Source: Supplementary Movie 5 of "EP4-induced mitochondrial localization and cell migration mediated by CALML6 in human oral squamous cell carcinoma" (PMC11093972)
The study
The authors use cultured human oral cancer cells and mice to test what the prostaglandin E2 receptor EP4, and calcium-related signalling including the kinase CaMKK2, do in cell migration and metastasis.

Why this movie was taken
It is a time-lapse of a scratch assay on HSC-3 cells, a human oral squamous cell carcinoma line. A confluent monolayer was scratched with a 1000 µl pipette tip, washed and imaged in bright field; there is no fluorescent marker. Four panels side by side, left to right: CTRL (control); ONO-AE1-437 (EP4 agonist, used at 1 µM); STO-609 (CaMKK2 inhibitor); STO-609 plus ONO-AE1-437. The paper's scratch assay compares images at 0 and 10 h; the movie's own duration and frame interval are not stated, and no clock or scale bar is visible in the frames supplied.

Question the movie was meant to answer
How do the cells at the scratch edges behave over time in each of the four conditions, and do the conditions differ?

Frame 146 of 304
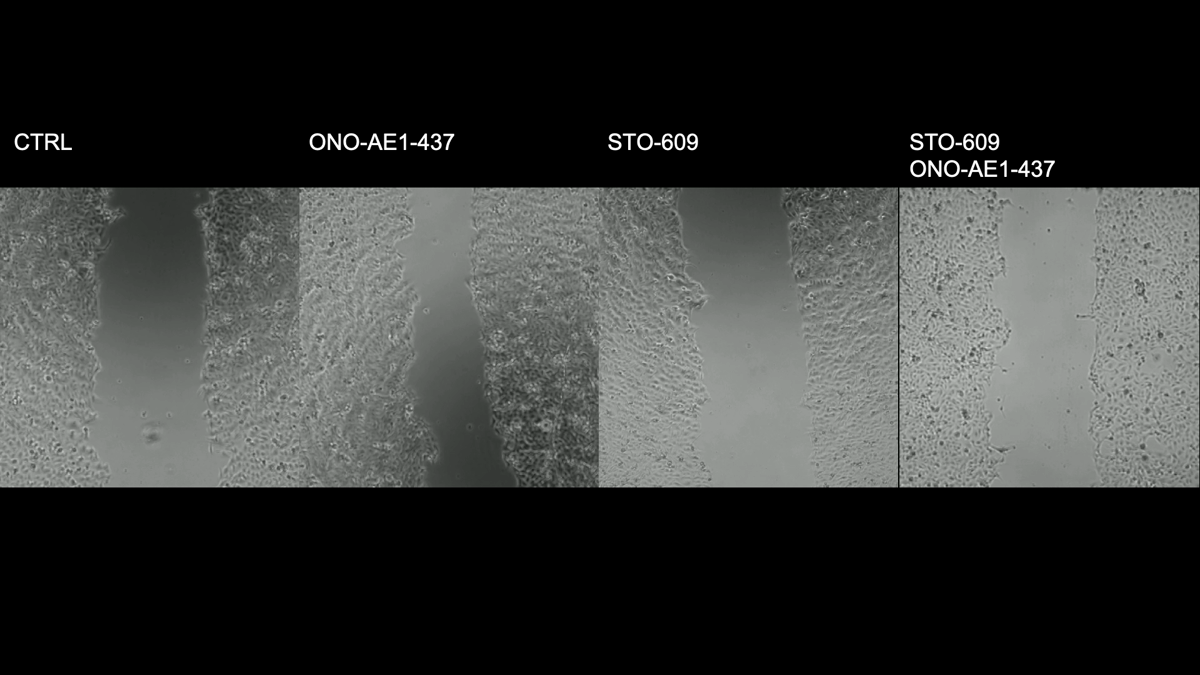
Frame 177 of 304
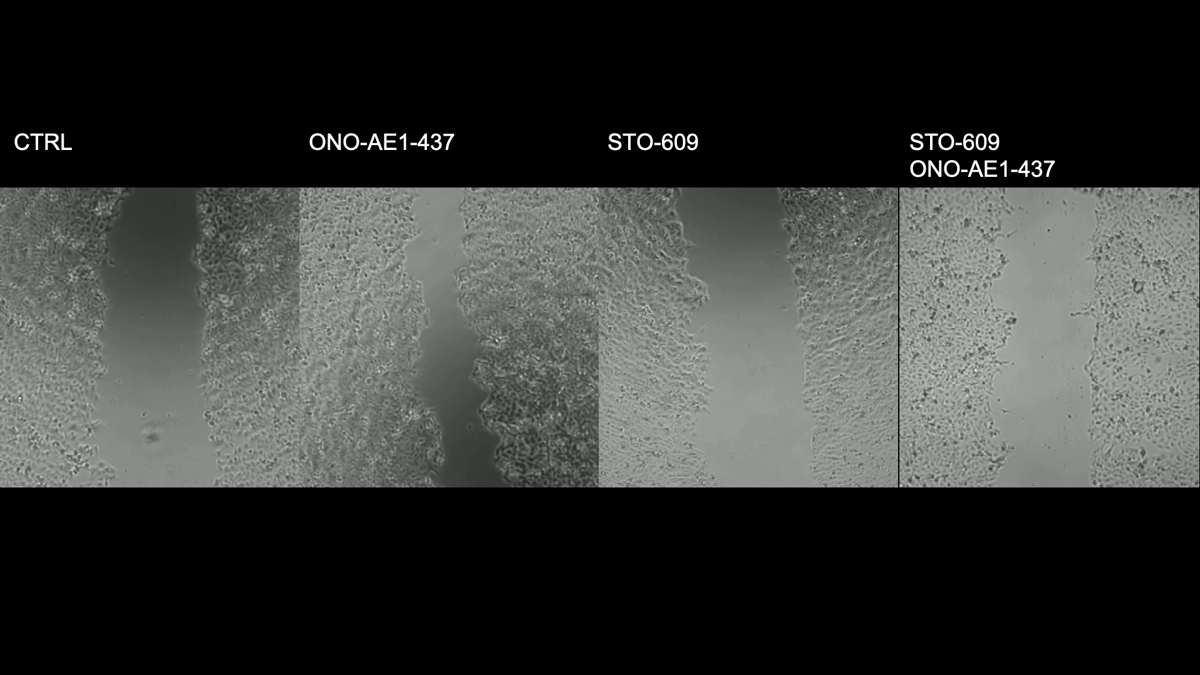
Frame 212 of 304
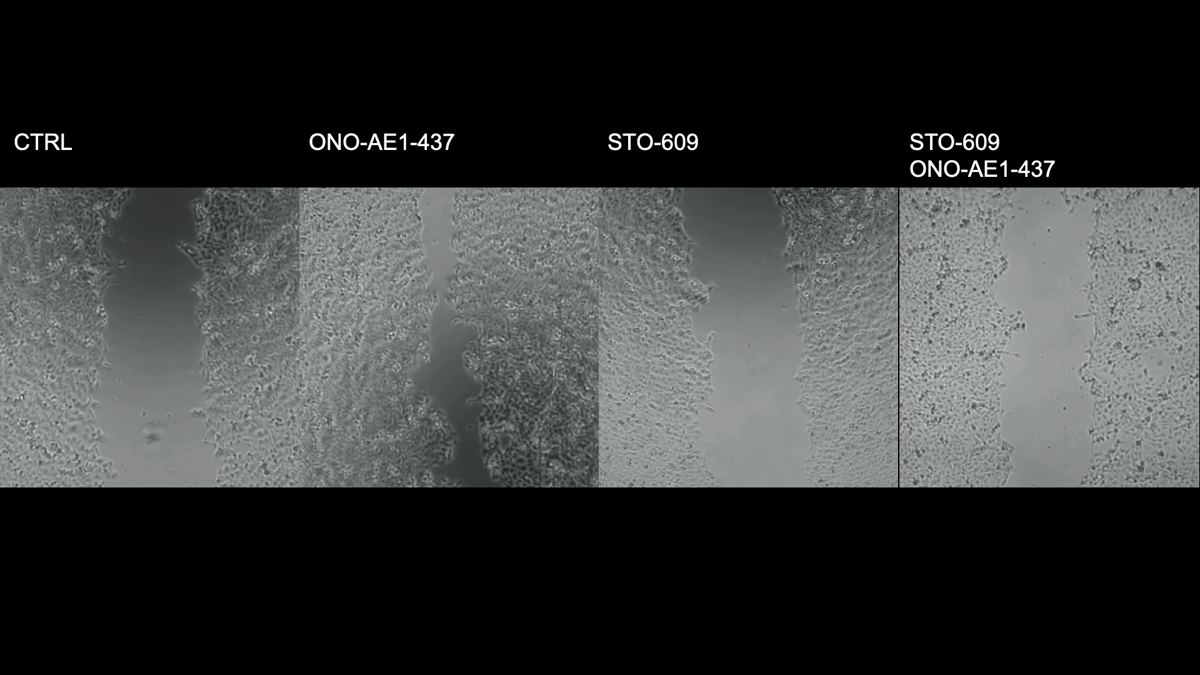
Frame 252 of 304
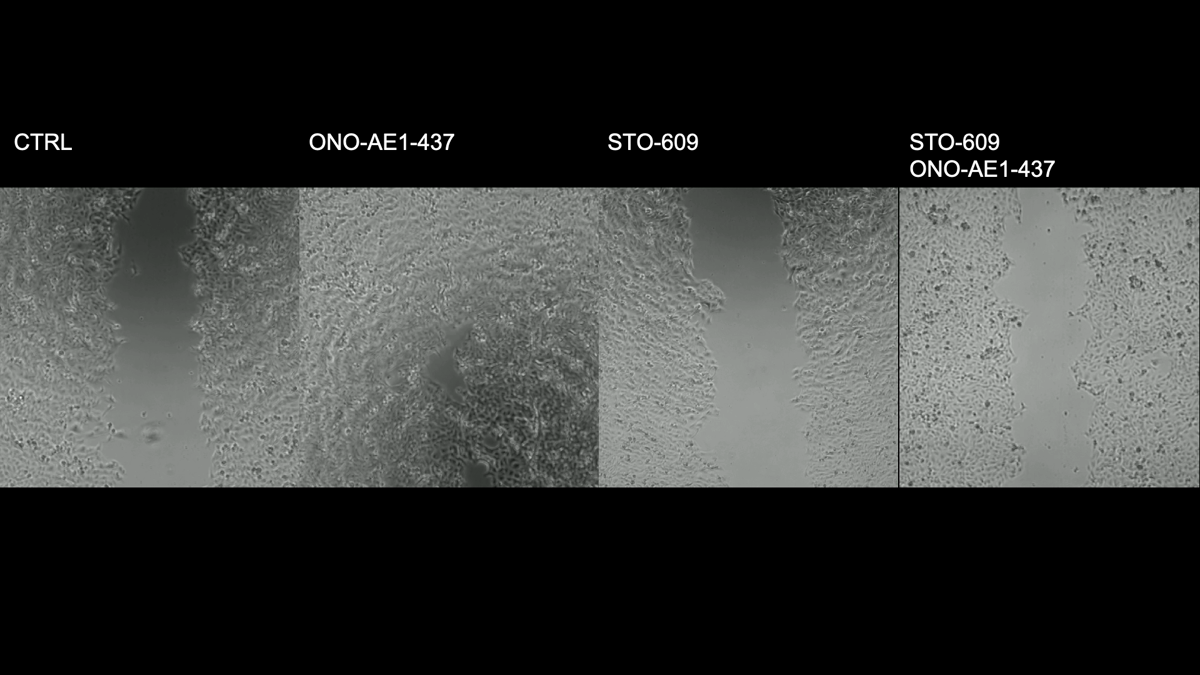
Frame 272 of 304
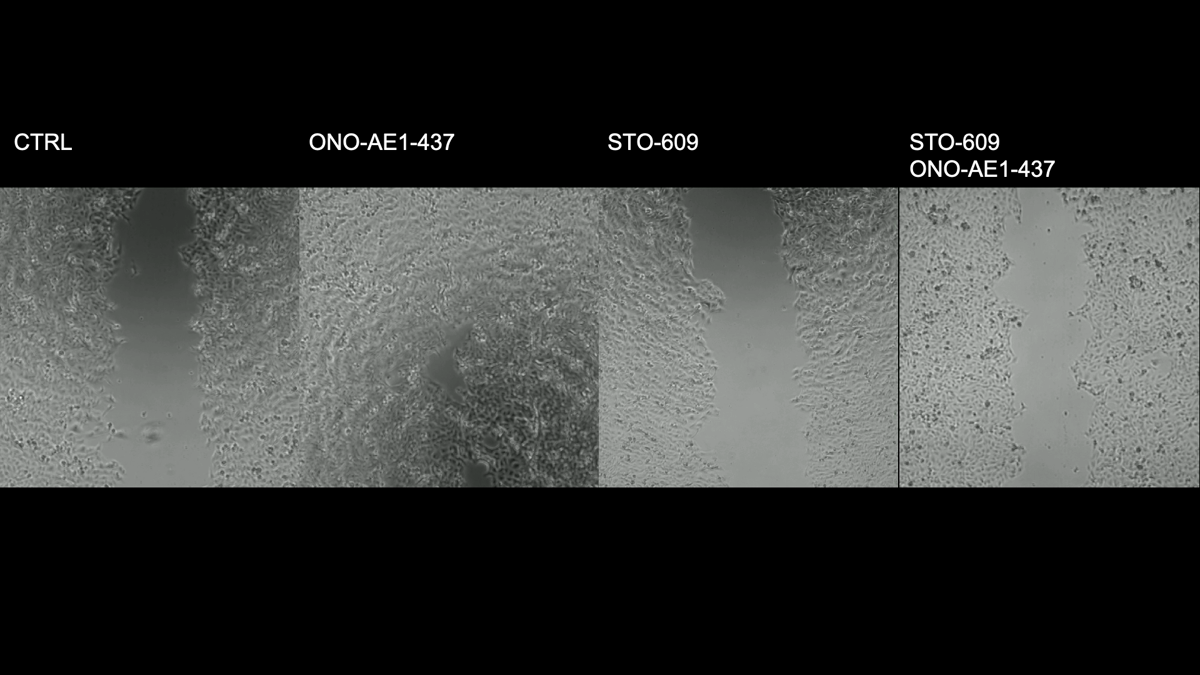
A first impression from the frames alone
A moving, opening and closing hole inside the advancing sheet. Frames: where a notch lay near frame 177, a small cell-free patch is enclosed by about frame 194, shifts toward the wound with its neighbours, looks larger near frames 225-241 and shrinks by frame 252. Knowledge: epithelial gaps can close by crawling or by an actin ring, and can open under tension. Inference: enlargement before closure suggests the followers are stretched while the front pulls, and shrinkage near front fusion suggests the pull then relaxes. The hole could act as a natural tension gauge for the EP4-stimulated sheet.

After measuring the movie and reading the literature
A short-lived hole behind a moving cancer-cell front
In one field of drug-stimulated oral cancer cells filling a scratch, one small hole appeared behind the front, moved along with it, grew about 3.5-fold until the two fronts touched, and was smaller in the last image; the front was slowing while the hole grew, so the idea that the front pulled it open is not supported.

The tests the tension idea needs, force mapping, myosin inhibition, cuts, a membrane dye and replicate holes, cannot be run on this movie. The one that can, hole growth against front movement, came out against it.

What is seen is one hole, in one agonist-treated panel, in five of 16 different images. The 304 frames are mostly repeats, and frames 252-304 are one held image. The patch has the grey level of the open wound and a bright rim, and it travels with the sheet while debris in the wound stays still. It is very probably bare substrate, though no dye confirms this.

Its area is 44, 51, 71, 163 and 87 px2 in images 12 to 16. Growth to image 15 is 3.4-3.7-fold at three grey-level tolerances. The last step is a fall at every setting, but by anything from 36 to 87%. Because the movie ends there, closure is not seen.

Its origin is open. It appears 4-11 px behind the earlier notch apex, on ground that had been textured sheet, with a bright bridge in front. Bridging of a deepened notch, parting of the sheet and loss of a cell all fit.

In the widest-opening step the hole's front edge moved 9 px and its rear edge 2 px. That alone would suggest stretch. But the wound margin at the same rows was slowing, by 7.5, 6, 4.5 and 3 px per image, as hole growth accelerated, and the strip of cells ahead of the hole narrowed from about 22 to 16 px. A front pulling its followers apart predicts the reverse. The image 15 margin comes from 17 of 36 rows, so this weakens the idea rather than disproving it. Fronts first touch when the hole is largest, and the single later decrease cannot separate relaxation from ordinary filling.

The full sequence appeared in none of four other scratch movies. Three had partly related events, picked out after looking: a gap behind a protrusion with EP4 overexpression, a bridged notch in shCALML6 plus agonist, and a faint interior patch in shCTRL plus agonist. Another HSC-3 agonist panel closed without a comparable hole in the views made. Unstimulated panels showed none at image 15, but they are not matched for closure or contrast.

The paper passages, Figs 1, 2 and 5 and the supplement text read report moving area, not holes. Agonist-induced myosin phosphorylation makes contractility plausible only. The nearest paper opened, PMC13469578, treats transient monolayer holes. What remains is one further example of a known kind.

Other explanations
1. Tension gauge (0.12). For: hole front edge 9 px against rear 2 px in one step; size falls after first contact. Against: margin slowing as the hole grows; strip ahead narrows; one hole, one shrinking step.
2. Cells ahead of the hole packed toward the slowing margin or toward contact, enlarging the gap (0.35, a post hoc reading overlapping with the favoured one). For: strip about 22 to 16 px. Against: image 15 margin from 17 rows, cell tracking weak.
Origin rivals: 3. notch bridged after deepening (0.45): bright bridge in image 12; but hole lies 4-11 px behind the earlier apex. 4. Sheet parting behind the margin (0.35): hole occupies former sheet; a gap also opened behind a protrusion with EP4 overexpression. 5. Cell loss, rounding or extrusion (0.2): pale patch at about (509-510,440) in images 10-11; no departing cell seen.
6. Flat thin cells over the patch (0.1): no dye, but grey level equals open wound.
7. Drift, focus or encoding artefact (<0.03): debris stationary, track consistent over 5 images.

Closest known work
Nearest opened: PMC13469578 (passages), a model of spontaneous holes in monolayers that discusses MDCK experiments on soft gels; holes follow local positive strain rate and may close or persist. Same: transient holes in a moving sheet. Differs: bulk sheets on soft gels, no nucleation at high friction; here a carcinoma scratch front in a well plate. What is left as new: only a single example in another cell type and setting.
PMC13290391 (opened, passages): HB-EGF raises edge traction and bulk stress in a wound assay; searched terms gave no biological hole.
PMC4309897, PMC4510701, PMC12527913 (abstracts only): gaps close by crawling and cable contraction.
PMC6110746 (abstract only): stress behind future leader cells. PMC13370384 (abstract only): contractility and contact rupture under stretch. PMC12859506 (abstract only): EP4 and IL-6 in oral cancer migration, no hole mentioned.

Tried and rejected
Texture census of all scratch panels: found the known hole in images 15-16 (239 and 94 px2) but missed it when small and gave many unchecked patches in low-contrast and fibroblast panels; no rates quoted. Patch correlation: peaks 0.2-0.6 with close second peaks, too weak for strain. Debris centroid routine: jumped between targets; stationarity rests on visible debris. Segmentation in other movies: leaked, so only shapes are described. Image 16 margin position: 2 rows, not used. My first explanation, that the leading rows pulled ahead of their followers, was dropped because the margin's own positions contradict it.

